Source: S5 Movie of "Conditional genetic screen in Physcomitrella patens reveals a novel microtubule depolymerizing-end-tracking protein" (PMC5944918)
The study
The authors screen for temperature-sensitive moss mutants with impaired growth, identify the mutated gene in one of them (CLoG1, previously uncharacterised), and ask where its protein is in living cells and what it does.

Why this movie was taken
It is one of several short close-ups of individual cortical microtubules, used to compare the CLoG1 signal with microtubule behaviour. A caulonemal cell (subapical, according to the text) stably expresses CLoG1 tagged at its C-terminus with mEGFP (green), from a constitutive promoter in a wild-type background, and mCherry-alpha-tubulin (red, microtubules). Yellow is overlap of the two. Single merged panel, high-resolution confocal with a nearly closed pinhole; both channels were background-subtracted and contrast-stretched, and red was also sharpened and smoothed, so background specks are expected. 27 frames, printed clock 0.0 to 33.8 s, about 1.3 s apart. The printed scale bar is 1 µm (the caption says 5 µm; use the printed one).

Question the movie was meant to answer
Where is CLoG1-mEGFP along a single microtubule, and does its position change as the microtubule's length and ends change over time?

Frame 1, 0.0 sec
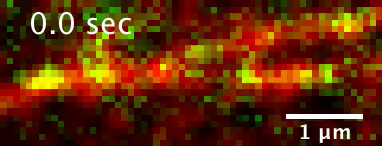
Cortical microtubules lie just beneath the plasma membrane of this caulonemal cell. They are hollow tubulin polymers whose ends switch between growth and rapid shrinkage, with the plus end usually the more dynamic. By rebuilding this array, the cell helps guide vesicle delivery and wall expansion, and associated proteins tune the process by binding the lattice, a growing tip or a shrinking tip. CLoG1's place is unknown here, so the experiment asks whether it stays put or moves with an end as polymer is gained or lost.

At the start, tubulin marks a roughly horizontal track and a second one diverging above it. CLoG1 does not coat them evenly: it sits in discrete patches, two strong ones on the left part of the lower track and others toward the right. Tubulin is weak for nearly 1 µm in the middle, and CLoG1 concentrates where strong tubulin signal resumes beyond that gap, with another spot at that segment's far limit. These could be two microtubule ends facing each other, but a filament dipping out of the thin optical plane would look similar. Overexpression may add extra binding, and single-pixel specks are unreliable. One frame gives neither polarity nor growth state, so whether these patches mark ends or lattice sites remains open.

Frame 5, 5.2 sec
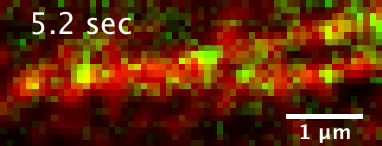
A microtubule in the lower track has probably begun to shorten from its left side, with CLoG1 on the retreating end. From 1.3 s the leftmost CLoG1 patch moves about 0.5 µm rightward in even steps (roughly 0.12 µm/s) and merges with the second patch of the starting frame by about 4 to 5 s. Tubulin thins where the patch stood; at 3.9 s a break separates it from polymer remaining farther left, which carries only a weak CLoG1 spot. Because polymer lay on both sides of the patch at the start, the end may have been hidden beside another filament, or a filament may have been severed there. Sliding of CLoG1 along intact lattice remains possible while the loss is this modest.

The weak middle zone fills with tubulin mostly within the first 2 to 3 s and its front then wavers, which fits a filament returning to the thin optical plane better than steady growth. CLoG1 near that zone brightens with little net displacement, and the spots bounding the right segment hold position, flickering in strength, while tubulin continues beyond the far one. That weakens my suggestion that this spot marks an end; it may sit on lattice. CLoG1 therefore shows two behaviours here, one mobile and one fixed.

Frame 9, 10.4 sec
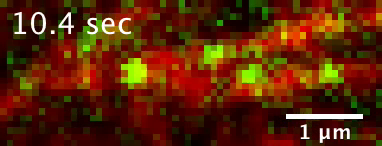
The microtubule probably keeps shrinking rightward, with CLoG1 riding the retreating end. The moving CLoG1 patch advances another 0.65 µm in 5.2 s, in similar steps each frame (roughly 0.13 µm/s, the earlier pace), and condenses into a compact spot. Tubulin drops to a patchy haze behind it; the contrast is clearest at 6.5 and 7.8 s, when strong polymer begins at or just ahead of the spot. CLoG1 could be held there by exposed or curling protofilaments, or could help remove tubulin; its position alone cannot separate these. Transport along an intact filament seems less likely now that tubulin loss follows the spot, though focus drift may add to the later dimming.

The other main CLoG1 patches, near the gap and on the right segment, stay nearly in place, so whole-cell drift is unlikely and CLoG1 need not be at a moving end. Near 7.8 s the left stretch appears to bend into the upper track, so the shortening filament may run across the middle zone into that track rather than along the lower segment. Polarity remains unknown.

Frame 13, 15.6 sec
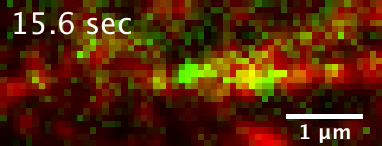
The microtubule probably keeps shortening from its left end, with CLoG1 tracking the retreating tip. Since 10.4 s the leading CLoG1 patch has moved about 0.7 µm rightward (roughly 0.14 µm/s, close to the earlier pace), possibly slowing in the last step. At 11.7 and 13.0 s it overlaps strong tubulin that continues ahead of it, while the stretch it has left fades to patchy haze. By 15.6 s the patch holds little tubulin itself, as expected if CLoG1 outlasts most of the polymer at the tip, though focus loss could also do this.

CLoG1 spreads along the filament at 13.0 s, bridging the moving patch and the one near the former gap; afterwards the two cannot be told apart, so the tip may have collected lattice-bound CLoG1. Patches farther right barely move, arguing against drift. The continuous track at 13.0 s also makes two facing ends less likely than one filament briefly out of focus. Whether CLoG1 drives the loss remains open.

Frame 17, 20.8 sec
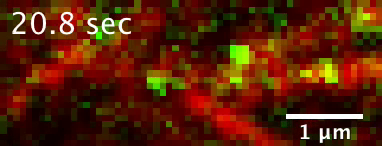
The microtubule's left end probably keeps shortening, with CLoG1 still at the retreating tip. The compact CLoG1 patch moves about another 0.65 µm rightward (roughly 0.12 µm/s, so the suspected slowing was not sustained), with tubulin mostly ahead of it. The patch also climbs slightly, so the shrinking polymer may belong to the upper track. CLoG1 ahead of the patch largely disperses by 16.9 s, before the tip arrives, which weakens my idea that the tip collects it. The spot on the right segment stays put beside persistent tubulin.

A second filament in the lower track probably shortens behind the first. At 16.9 s tubulin still runs below and behind the main patch, and a smaller CLoG1 spot at the left part of this remnant tightens and moves about 0.3 µm rightward by 20.8 s (0.07 to 0.08 µm/s), while tubulin fades around and behind it. The haze left by the first end was therefore at least partly this neighbour.

Below, another microtubule extends obliquely toward the vacated region by about 0.8 µm, probably growing, though a late jump suggests refocusing or sideways movement too. CLoG1 is not concentrated at its leading end, a useful contrast that favours shrinking over growing tips. Whether CLoG1 promotes the loss remains untested.

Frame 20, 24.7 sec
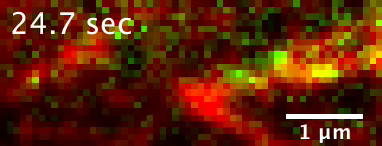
The microtubule's left end probably keeps shortening, with CLoG1 still on the retreating tip. The compact CLoG1 patch moves about 0.5 µm rightward in three similar steps (roughly 0.13 µm/s, unchanged), leaving little tubulin where it stood at 20.8 s. By 24.7 s it lies beside the right segment, where tubulin has strengthened and the resident CLoG1 patch, after spreading leftward, remains nearly in place. The two signals may soon be inseparable. A separate CLoG1 patch just below and behind the moving tip, near the former gap, barely shifts, so it is probably bound to lattice of the lower filament.

The second, trailing end probably follows. Its CLoG1 spot moves another 0.25 µm by 22.1 s, with the lower track now nearly empty of tubulin behind it. There it meets the tip of the oblique microtubule and weakens; only a faint trace lies farther right at 23.4 s, and by 24.7 s it cannot be told from the patch near the former gap. It may have reached that patch, but the crossing hides the handover.

The oblique microtubule gains perhaps 0.2 µm by 22.1 s, then its end pauses as tubulin there brightens and broadens, probably from bending, overlap or refocusing. CLoG1 does not persistently mark it. Steady tip association is now well supported, but causation is not.

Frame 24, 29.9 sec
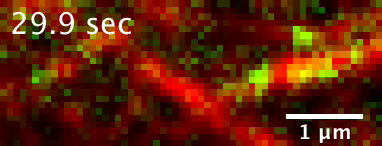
Two microtubule ends now probably shorten separately, each carrying CLoG1, though the first has slowed. The main CLoG1 patch keeps its pace only until 26.0 s, about 0.2 µm farther along; it then gains only about 0.1 µm along the track in 3.9 s while shifting about 0.25 µm sideways, away from the lower segment rather than merging with its resident patch. That supports placing this end on the upper track and suggests its shortening has nearly paused while the filament swings or refocuses. Only weak tubulin lies around it by 29.9 s.

The CLoG1 patch near the former gap, until now nearly fixed, tightens at 26.0 s and then moves about 0.3 µm rightward (roughly 0.08 µm/s) with strong tubulin just ahead. This fits the trailing end having reached that patch and continued along the lower filament, though the link was hidden at the crossing. Faint polymer behind it at 29.9 s leaves room for a focus change or sliding. The resident CLoG1 redistributes along persistent lattice.

The oblique microtubule resumes probable growth, extending about 0.6 to 0.7 µm (roughly 0.12 µm/s), with no CLoG1 concentrated at its tip. This strengthens the contrast between shrinking and growing ends, but not causation.

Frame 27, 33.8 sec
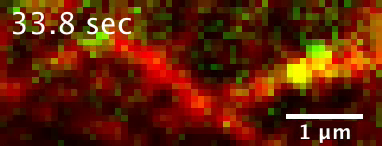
The second microtubule end probably keeps shortening, with CLoG1 still riding it. Its spot moves about 0.5 µm rightward (roughly 0.13 µm/s, matching the first end) and reaches the segment's resident CLoG1, where the signals merge into a strong patch, so its exact endpoint is uncertain. Moderate tubulin persists behind it, which suggests a neighbouring filament remains there, or that CLoG1 slides along lattice.

The main CLoG1 patch moves about 0.3 µm right and down, meeting the lower segment by 33.8 s. This corrects my view that it was separating from that segment: the upper filament's end may be bending toward it or shortening alongside it.

The oblique microtubule extends by perhaps 0.4 µm, mostly in the last step, which suggests growth plus refocusing. The CLoG1 now beside its tip was there beforehand, so it is not evidence of tracking growth. Overall, CLoG1 can occupy lattice but most clearly follows retreating ends; whether it promotes shrinkage remains untested here.

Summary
Cortical microtubules in this caulonemal cell gain and lose tubulin at their ends, and associated proteins can bind their lattice or tips. At the start, CLoG1 sits in discrete patches along the tracks. From about 1 s the leftmost patch moves rightward, absorbs its neighbour and becomes compact, with strong tubulin mostly ahead and haze behind. It covers about 3 µm by 24.7 s at a steady pace near 0.13 µm/s, so it probably rides a shortening end. After 26 s it nearly pauses, swings sideways, and reaches the lower segment by 33.8 s.

A second, smaller CLoG1 spot follows along the lower track from about 17 s, with tubulin lost behind it, and probably marks a second retreating end. It is obscured at a crossing near 23 to 25 s, after which a spot in line with it moves on and merges with a resident patch by 33.8 s. Other patches stay nearly in place on persistent lattice for many seconds. From about 16 to 34 s an oblique microtubule extends, with a pause, into the vacated region without a CLoG1 cap. My early reading of two ends facing across a gap did not hold up.

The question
Partly answered. CLoG1 occupies discrete lattice sites and concentrates most clearly at a retreating end. Its position changes as that end shortens: compare 1.3, 10.4, 20.8 and 24.7 s, with 6.5–7.8 s best for seeing tubulin ahead of the patch. Nearly stationary patches argue against whole-cell drift. The oblique microtubule's tip (20.8–33.8 s) lacks concentrated CLoG1 as it probably grows, favouring shrinking over growing ends. This is one example here, but a companion movie of the same study (S8) shows the contrast on a single filament: its growing end carries no CLoG1 cap, and a CLoG1 spot rides that end back once it starts to shrink. Overlapping filaments, weak tubulin and focus changes obscure the exact ends, especially after 24.7 s. Polarity is unknown, and localisation cannot show whether CLoG1 drives shortening.

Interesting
1. The main end retreats at a nearly constant pace, about 8 µm/min, from 1.3 to 26 s; the second end is less regular, about 5 to 8 µm/min. CLoG1 might set or limit the pace of tubulin loss, or just follow it. Moderately sure of the pace, unsure of the cause. Test: measure shrinkage at polarity-identified ends (EB1 marker) in wild type, mutant and overexpressor, and with purified CLoG1.

2. The moving patch strengthens by about 12 s but does not keep growing over 3 µm, and CLoG1 ahead disperses near 16.9 s. Tip molecules may exchange rather than accumulate by sweeping. Low confidence, because focus and contrast affect brightness and the patch is partly saturated. Test: tip photobleaching and single-molecule imaging at near-endogenous expression.

3. Some CLoG1 patches stay for many seconds on persistent lattice. They could mark crossovers, damaged lattice or stabilised sites that halt shrinkage. Persistence is fairly certain, function speculative. Test: track whether shrinking ends pause at these patches more often than elsewhere, with and without repeated crossovers.

